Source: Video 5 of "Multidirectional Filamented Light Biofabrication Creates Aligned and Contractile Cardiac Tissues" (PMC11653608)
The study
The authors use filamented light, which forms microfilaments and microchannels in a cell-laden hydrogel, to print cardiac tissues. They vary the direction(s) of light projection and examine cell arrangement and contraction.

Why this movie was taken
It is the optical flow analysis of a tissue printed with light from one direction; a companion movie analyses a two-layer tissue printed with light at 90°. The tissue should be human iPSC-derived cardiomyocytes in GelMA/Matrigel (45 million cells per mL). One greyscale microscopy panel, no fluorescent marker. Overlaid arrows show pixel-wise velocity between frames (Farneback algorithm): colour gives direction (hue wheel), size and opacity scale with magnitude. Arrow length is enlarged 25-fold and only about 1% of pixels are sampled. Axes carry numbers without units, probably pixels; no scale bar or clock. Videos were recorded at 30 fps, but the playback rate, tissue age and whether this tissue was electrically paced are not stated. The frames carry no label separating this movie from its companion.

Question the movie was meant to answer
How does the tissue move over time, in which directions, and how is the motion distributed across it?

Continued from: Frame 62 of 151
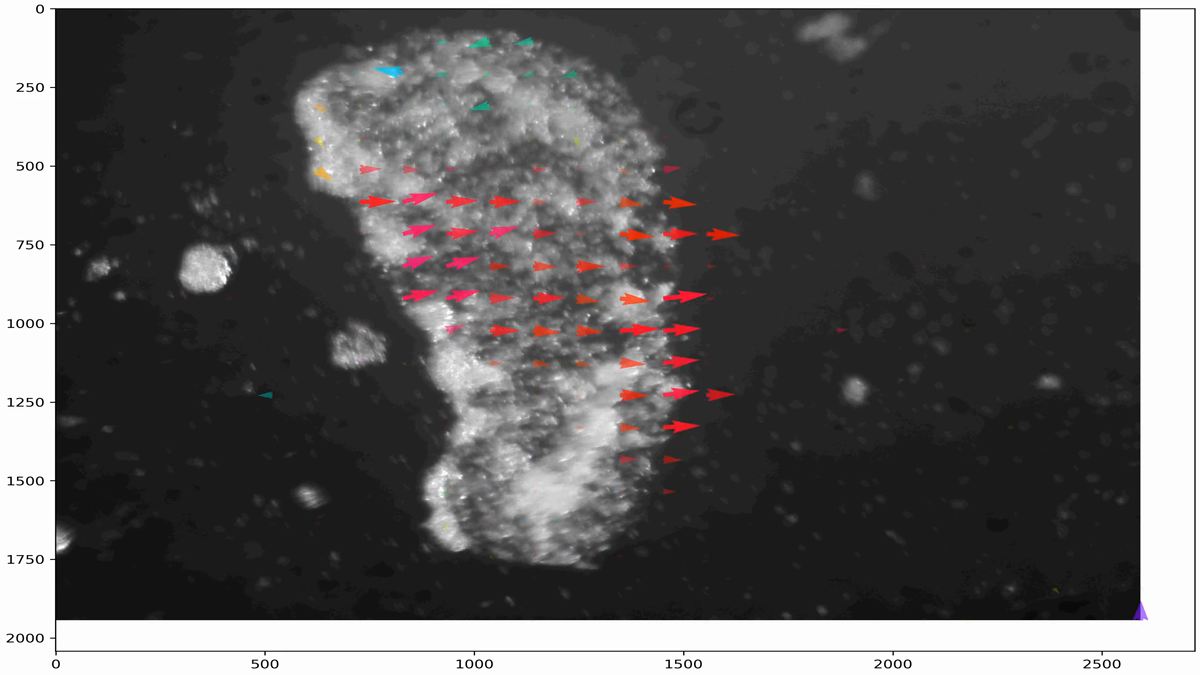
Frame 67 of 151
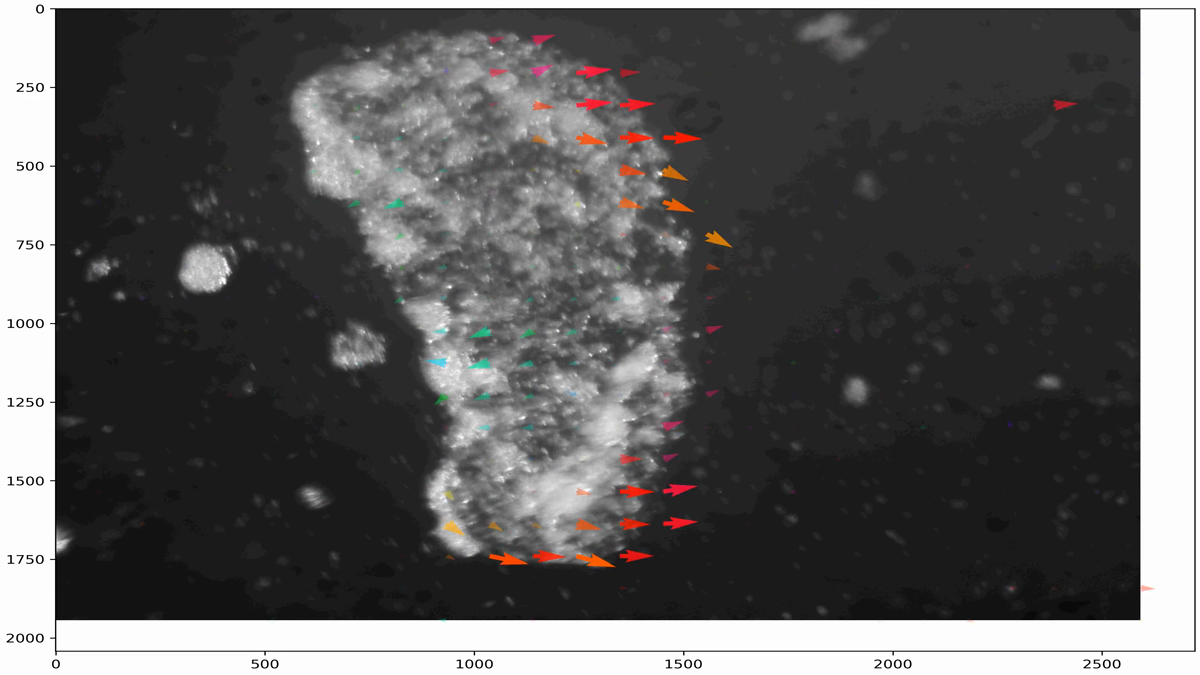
The tissue is relaxing in the same regional order as in the previous beat, confirming that the far flank's outward motion was the start of release. The near-side pull disappears within a frame step as the narrow end reverses toward the far side. Cells along the near flank at mid-length then return more slowly the opposite way, so the middle now widens rather than shifts. Calcium reuptake is probably letting cross-bridges detach while stretched gel recoils.

The narrow end's near corner also moves away from the broad end, but its far corner does not and the tissue's length barely changes. That corner is therefore probably rotating back with the narrow end, undoing the tilt it took during contraction, rather than showing lengthwise re-extension. The near shoulder starts a faint outward return early, before the crown moves, so that region is not necessarily last to let go, as I had implied.

The crown and far shoulder accelerate toward the far side last. This delay has now recurred after each contraction, pointing to stable differences in stiffness, attachment or calcium decline, though motion alone cannot choose among them.

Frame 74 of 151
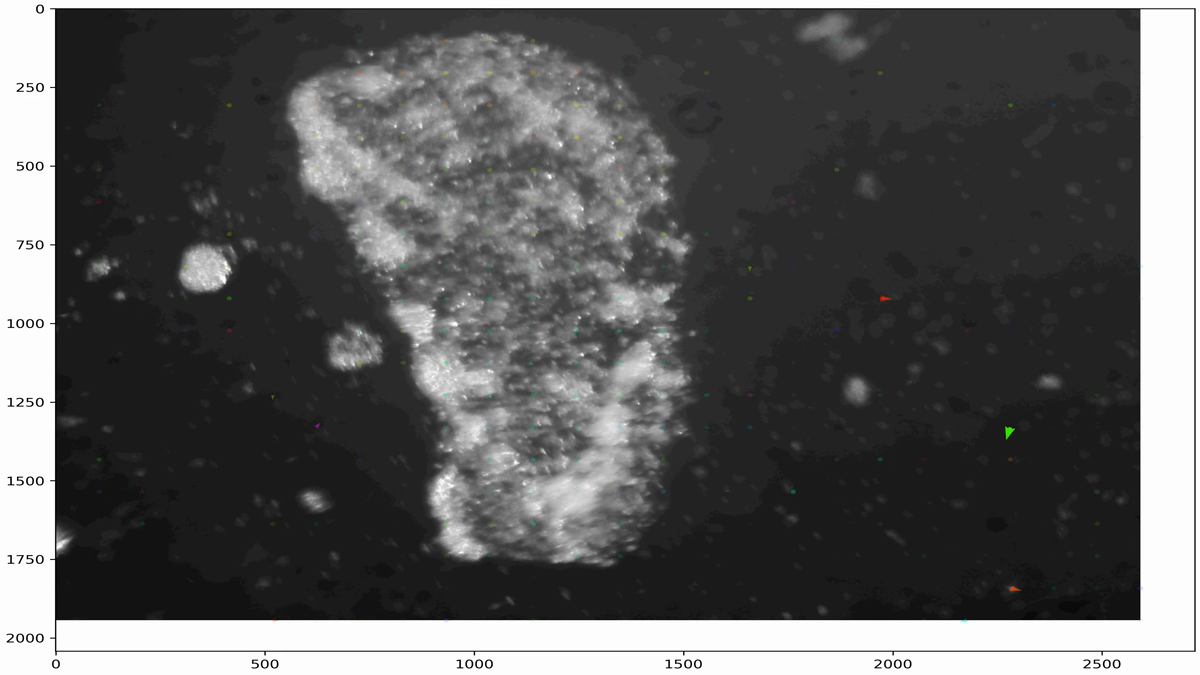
The tissue completes its relaxation and enters diastole. Release first involves almost the whole block: the near shoulder and mid-length move outward on the near side, while the crown, far shoulder and narrow end move toward the far side. I was therefore wrong to put the crown last; the narrow end recoils just as late. The arrows swell for one frame step, but cells are displaced only a little farther then than in the steps beside it, so this is a steady, broadly shared recoil rather than a sudden snap.

Both shoulders and the near corner of the narrow end tilt the same way, away from the crown, while length hardly changes. The block is thus sliding and turning back as well as widening, and crosswise recoil dominates at mid-length, perhaps because the gel and cell network store more strain that way.

The near shoulder keeps returning toward the narrow end after the far side fades. The middle then drifts weakly toward the near side, far flank included, resembling the settling after the previous beat and probably viscoelastic overshoot. The near-stillness that follows suggests low active tension, with calcium presumably back near its resting level.

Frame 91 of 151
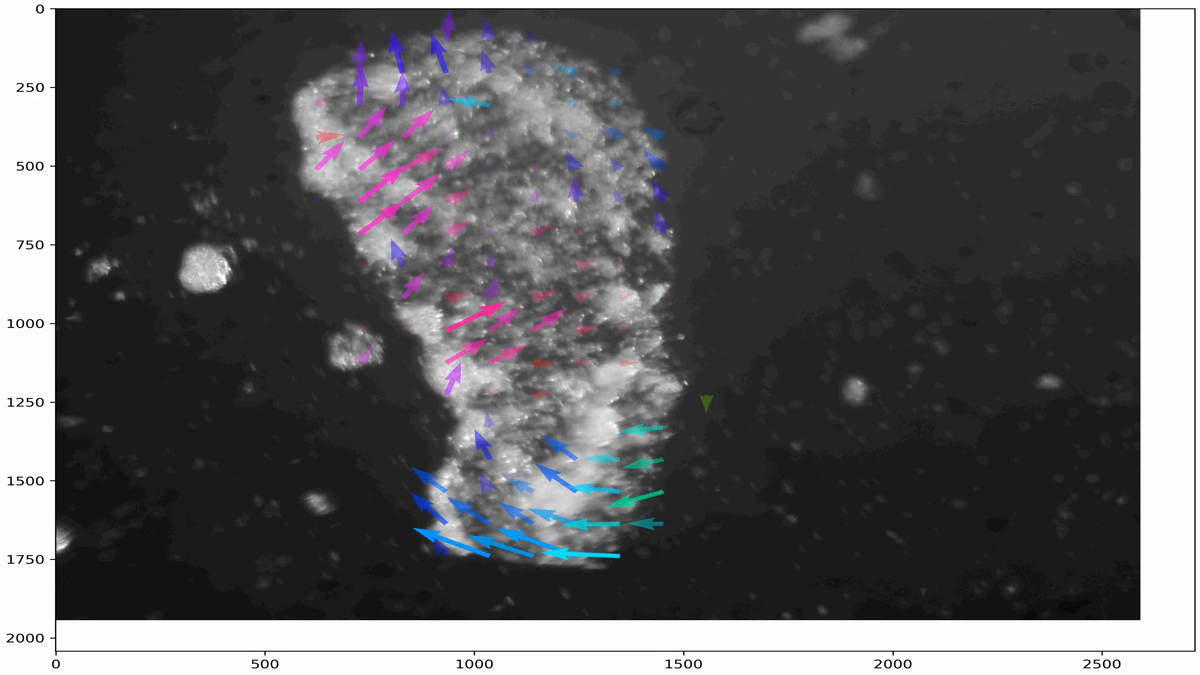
The tissue stays in diastole for most of this interval, then starts a third contraction at frame 88, 32 frames after the last. Three evenly spaced beats strengthen the case for a steady rhythm, but do not separate pacing from the automaticity that iPSC-derived cardiomyocytes often show.

The beat opens as before: the far flank pulls inward from shoulder to mid-length while near-side crown cells and the narrow interior move toward it. Within three frames the leading motion changes. The near shoulder and near mid-length pull obliquely inward, the crown moves away from the narrow end, and the narrow end swings toward the near side and slightly toward the broad end. These opposing motions shear the block as the near margin draws in, forming a waist.

Such close repetition suggests a fixed pattern of structure or activation. In layers of human iPSC-derived cardiomyocytes excitation travels at roughly 0.1 to 0.2 metres per second (PMC7844414, PMC7511828), several millimetres per frame if playback is 30 fps, so slower force build-up or dragging by neighbours may explain part of the delay, though tissue size and conduction are unknown here.

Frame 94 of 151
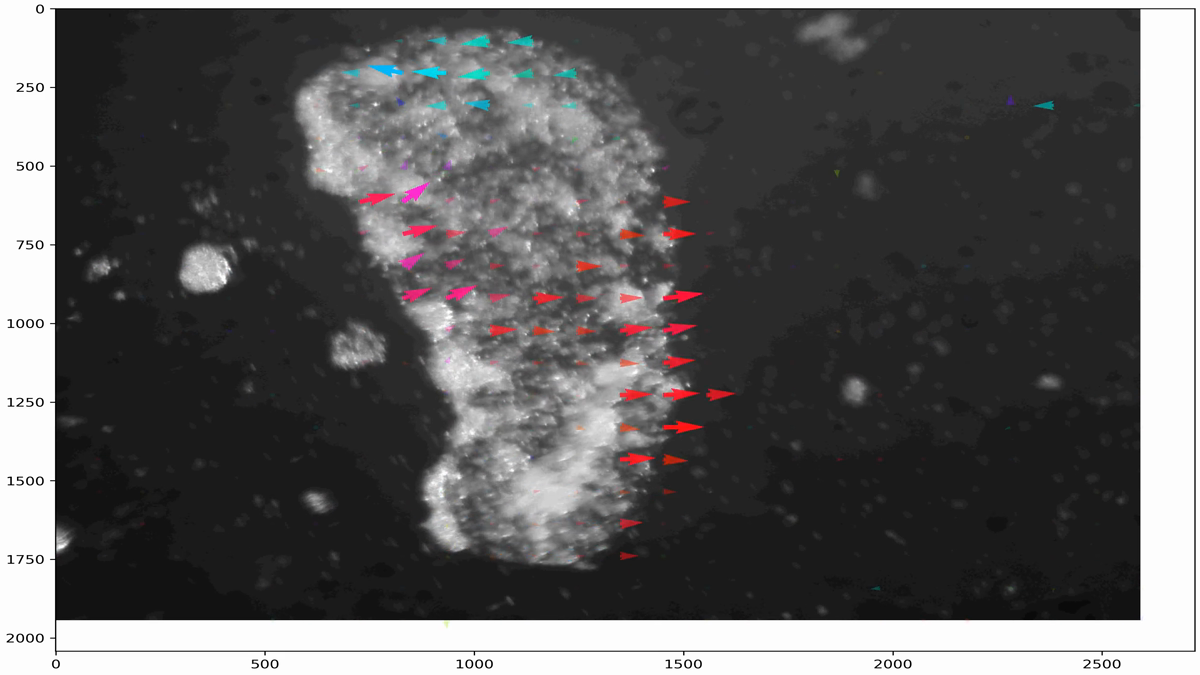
The tissue is passing through peak contraction, and its middle switches from narrowing to widening. At first near-side cells move toward the far side faster than the far flank, which still compresses the middle. Speeds then become more even across the width as the far flank is carried outward. When the near shoulder's oblique pull drops sharply, the far margin outpaces the interior, so the middle is lengthening crosswise. My earlier reading of this outward motion as simply the start of release was therefore incomplete: it begins as transport by the near-side pull and becomes recoil.

The narrow end's swing fades steadily and then stops, with only its far corner faintly reversing, while the crown turns from moving away from the narrow end to moving toward the near side. Parts of the tissue may thus still be loaded while others release, probably because calcium and cross-bridge force decline against uneven stiffness or attachment. Rise and turnover take about six frames, as in the previous beat, so the sequence is reproducible.

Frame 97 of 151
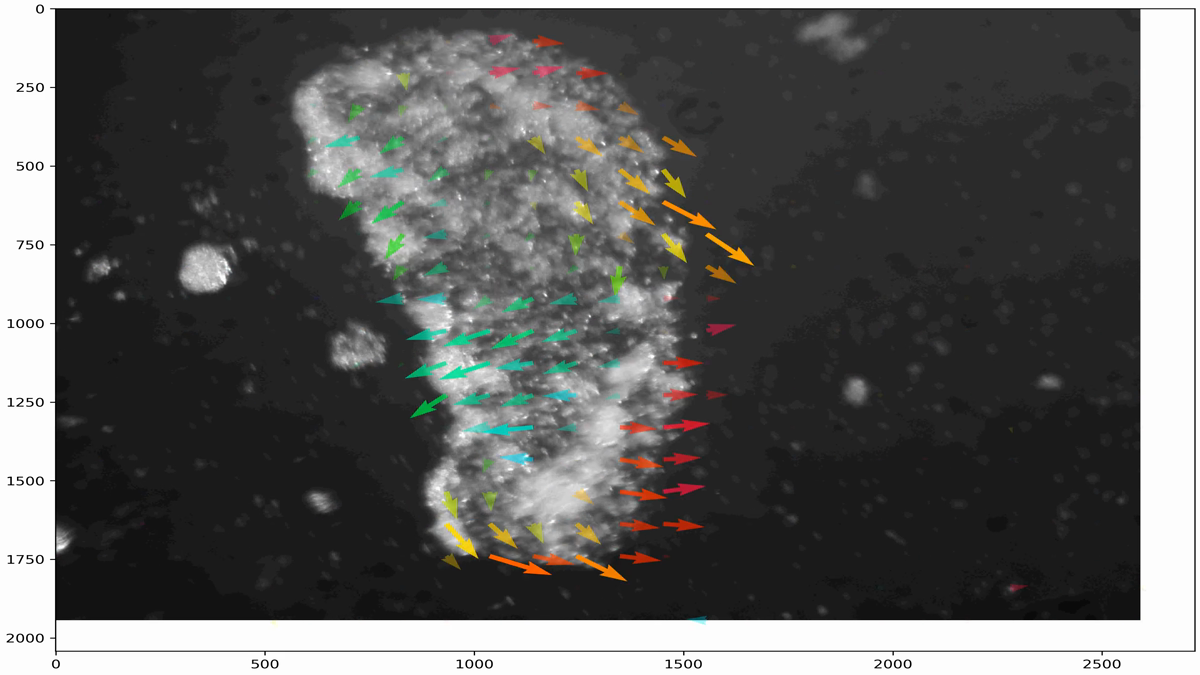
The tissue is relaxing from its third contraction, and the release spreads inward from the far side. The near-side pull and crown motion vanish within one frame step, while the far flank moves outward, the narrow end swings toward the far side and the far shoulder starts outward. The near flank at mid-length barely returns until the last step, when it begins moving back toward the near side. From the start of this interval the middle has regained about half of the width it had lost. The near shoulder, by contrast, has only just begun to let go and the crown is still displaced.

The arrows lengthen across most of the block in the last step, but the cells themselves move no farther then than in other steps of this release, so this is not evidence for a synchronous snap. Near-side cells move roughly opposite to their oblique contraction path, as expected if calcium reuptake lets cross-bridges detach and strained gel and cells recoil elastically. Both shoulders also tilt toward the narrow end, moving lengthwise the same way as that end. This lengthwise part is displacement of the block, whereas crosswise widening is clear.

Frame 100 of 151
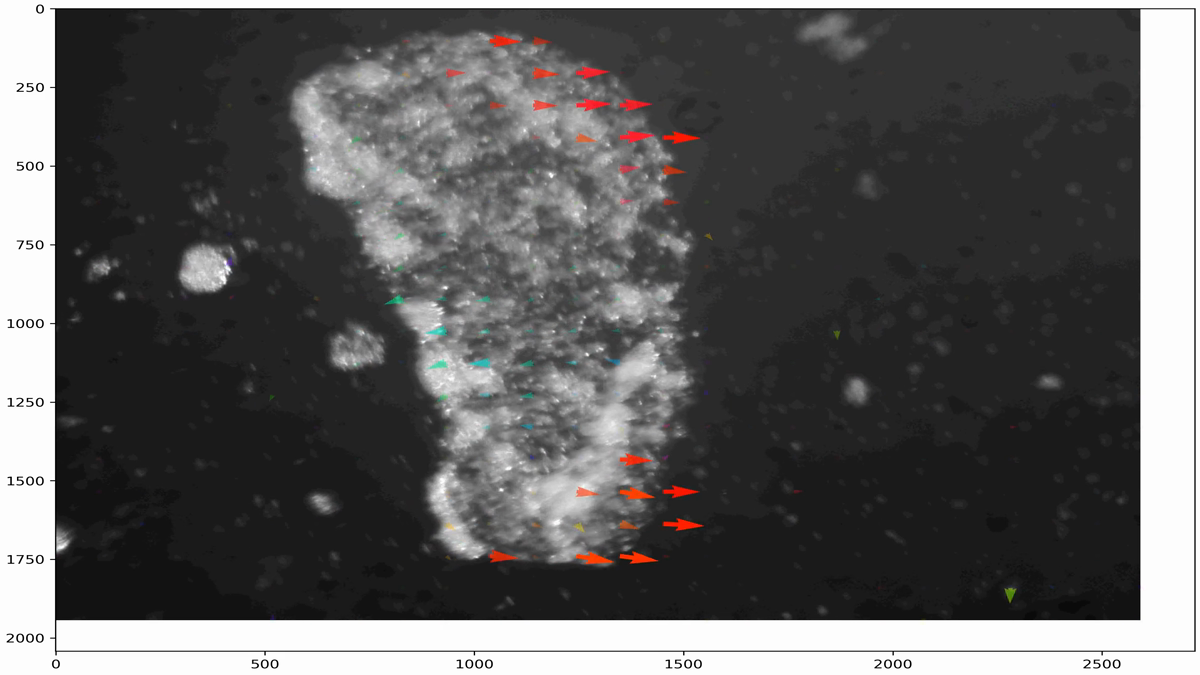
The tissue is in the main part of its relaxation, with nearly every region now recoiling. Over these three frames the middle regains almost all the width it had lost at peak contraction. Near mid-length returns strongly toward the near side, the near shoulder follows outward, and the crown, far shoulder and narrow end move toward the far side, quickest at the end of the interval. Single steps vary together across the whole block, probably because frames are unevenly spaced, so only the trend over several frames is reliable; recoil is sustained, not a burst followed by a slow tail.

The far flank at mid-length stops first while the near side keeps moving outward, so the middle widens from one side. The narrow end's far corner keeps moving after its near corner begins to settle. This supports the two ends sharing the late recoil, probably through stiffer or more strained gel, or slower calcium decline there.

Both shoulders continue to move toward the narrow end even as crosswise motion dominates. Lengthwise return of the block is therefore weaker than crosswise recoil but not over.

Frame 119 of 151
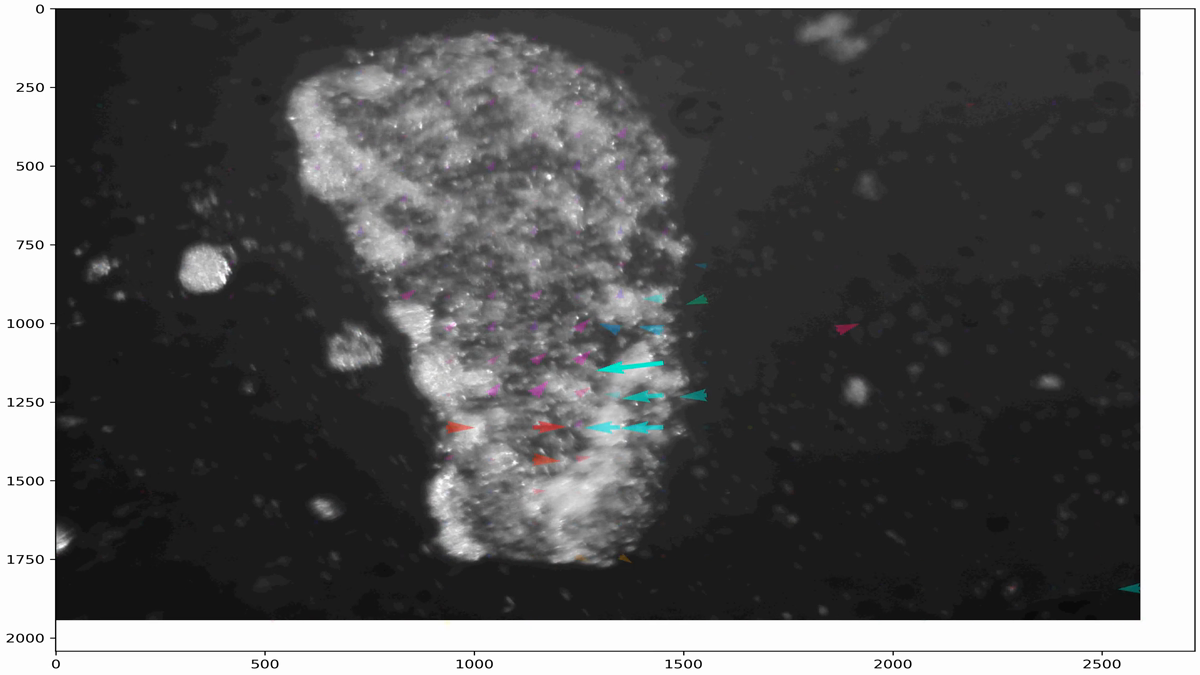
The tissue finishes relaxing, rests through diastole and begins a fourth contraction, 31 frames after the last. The crown, far shoulder and narrow end stop within three frames, leaving only the near shoulder's margin drifting outward and toward the narrow end. Lengthwise settling there outlasts most crosswise recoil. Near-stillness then suggests low active tension.

The new stroke starts in the middle: the far flank pulls inward while cells across the narrow interior move toward it, some tilting toward the broad end. These motions meet just inside the dense far-side patches, so that strip is being compressed. Its cells may contract first or most strongly, or softer gel there may yield to its neighbours.

The shoulders, crown and narrow end are nearly still, whereas the far shoulder was already moving when earlier strokes first appeared. The difference may only be the moment sampled, but far mid-length moving before the narrow end and near shoulder again fits a stable pattern of force build-up, activation or attachment. In sheets of iPSC-derived cardiomyocytes the first site to contract need not be the first excited (PMC7511828), so this site cannot be called a pacemaker.

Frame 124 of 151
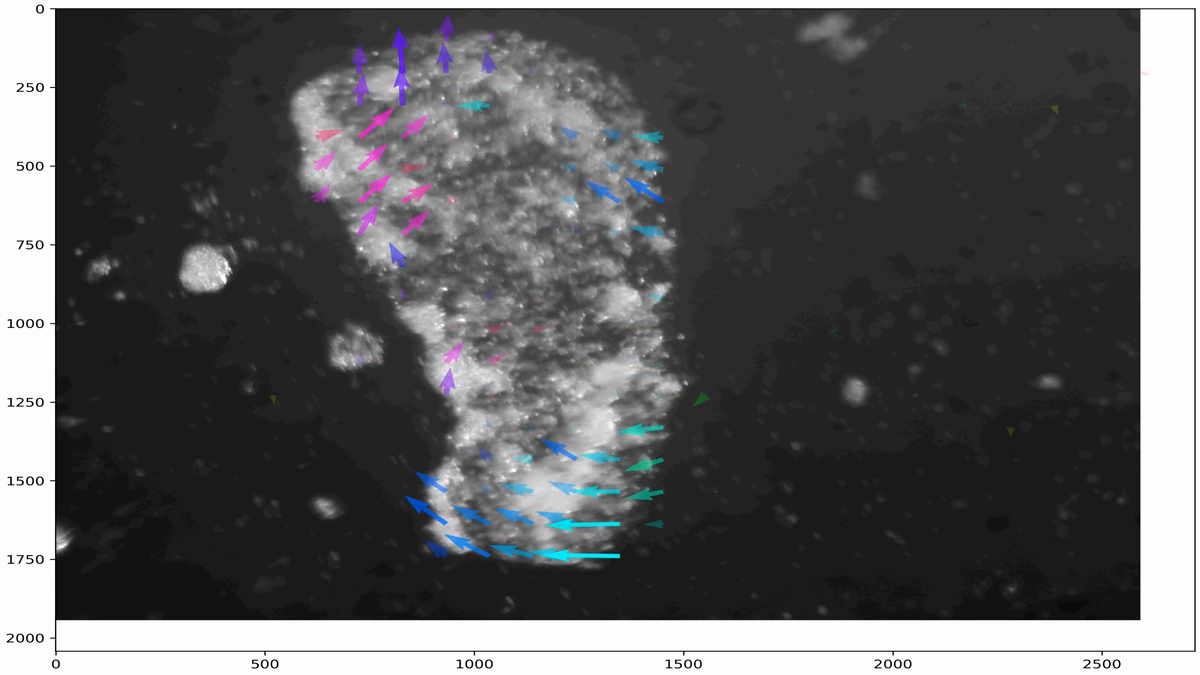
The fourth contraction spreads from mid-length to both ends, reaching the near shoulder last. The far flank pulls inward alone for a frame or so. Then cells on both sides of the crown converge, the far shoulder moves obliquely inward, the narrow interior moves toward the far side and the narrow end swings the opposite way. The shoulder and crown simply join two frames later, so their earlier stillness was only a matter of the moment sampled.

The mid-length pull peaks over two frames and collapses just as the near shoulder starts. The near flank at mid-length now turns lengthwise toward that shoulder, probably dragged by it, while the crown moves away from the narrow end. Mid-length cells have not rebounded, so their force is probably balanced by stretched gel and neighbours rather than released. The narrow end still swings. This staged handover repeats earlier beats, fitting fixed differences in activation, force build-up or attachment; motion alone cannot separate them.

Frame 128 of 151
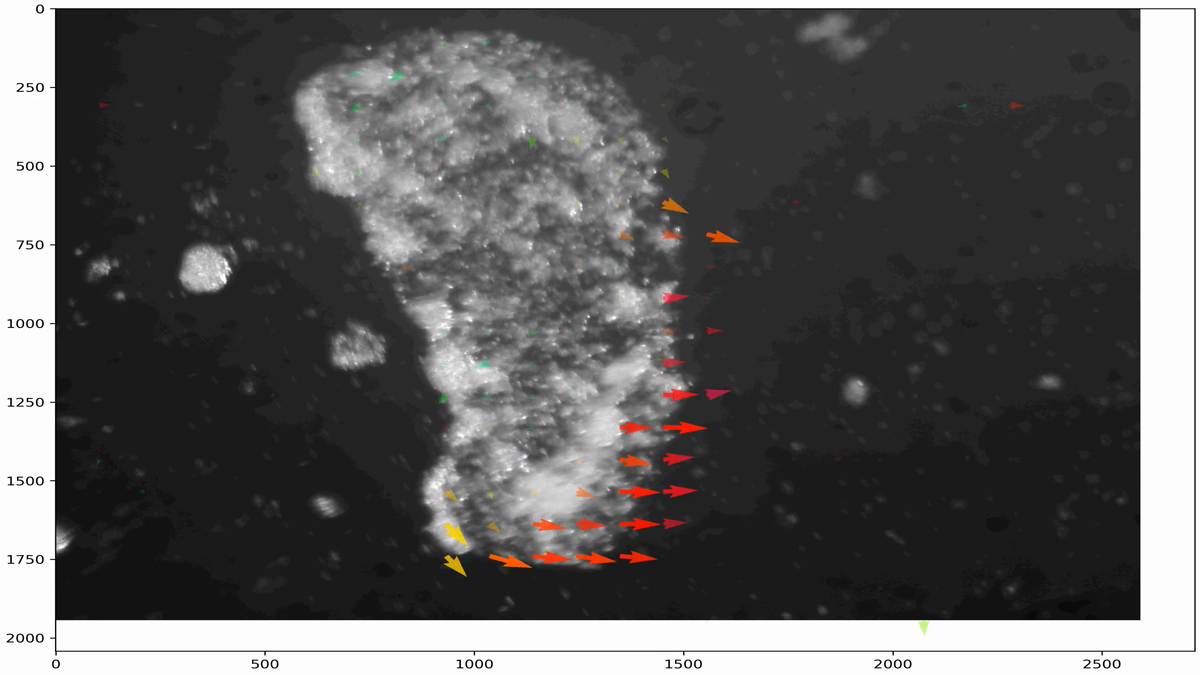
The fourth contraction peaks in the near shoulder and then hands over to relaxation on the far side. Over about three frames the shoulder's oblique pull narrows the broad end and carries mid-length across, turning crosswise as it reaches the far flank, while the crown moves toward the near side. The pull then shrinks to the margin just below the shoulder and disappears, with the crown fading alongside it.

As that pull weakens, the narrow end reverses, first at its far corner and then at its near corner, which tilts away from the broad end. The far flank keeps moving outward after the pull is gone, while the near flank and interior lie almost still, so the middle widens from one side.

The far flank slows at mid-length over these frames while the narrow end keeps its speed, so recoil is not following a single decay. Cross-bridge force may be declining gradually as calcium is cleared, with near-side cells still holding tension, but viscoelastic gel or firmer near-side attachment could look the same.

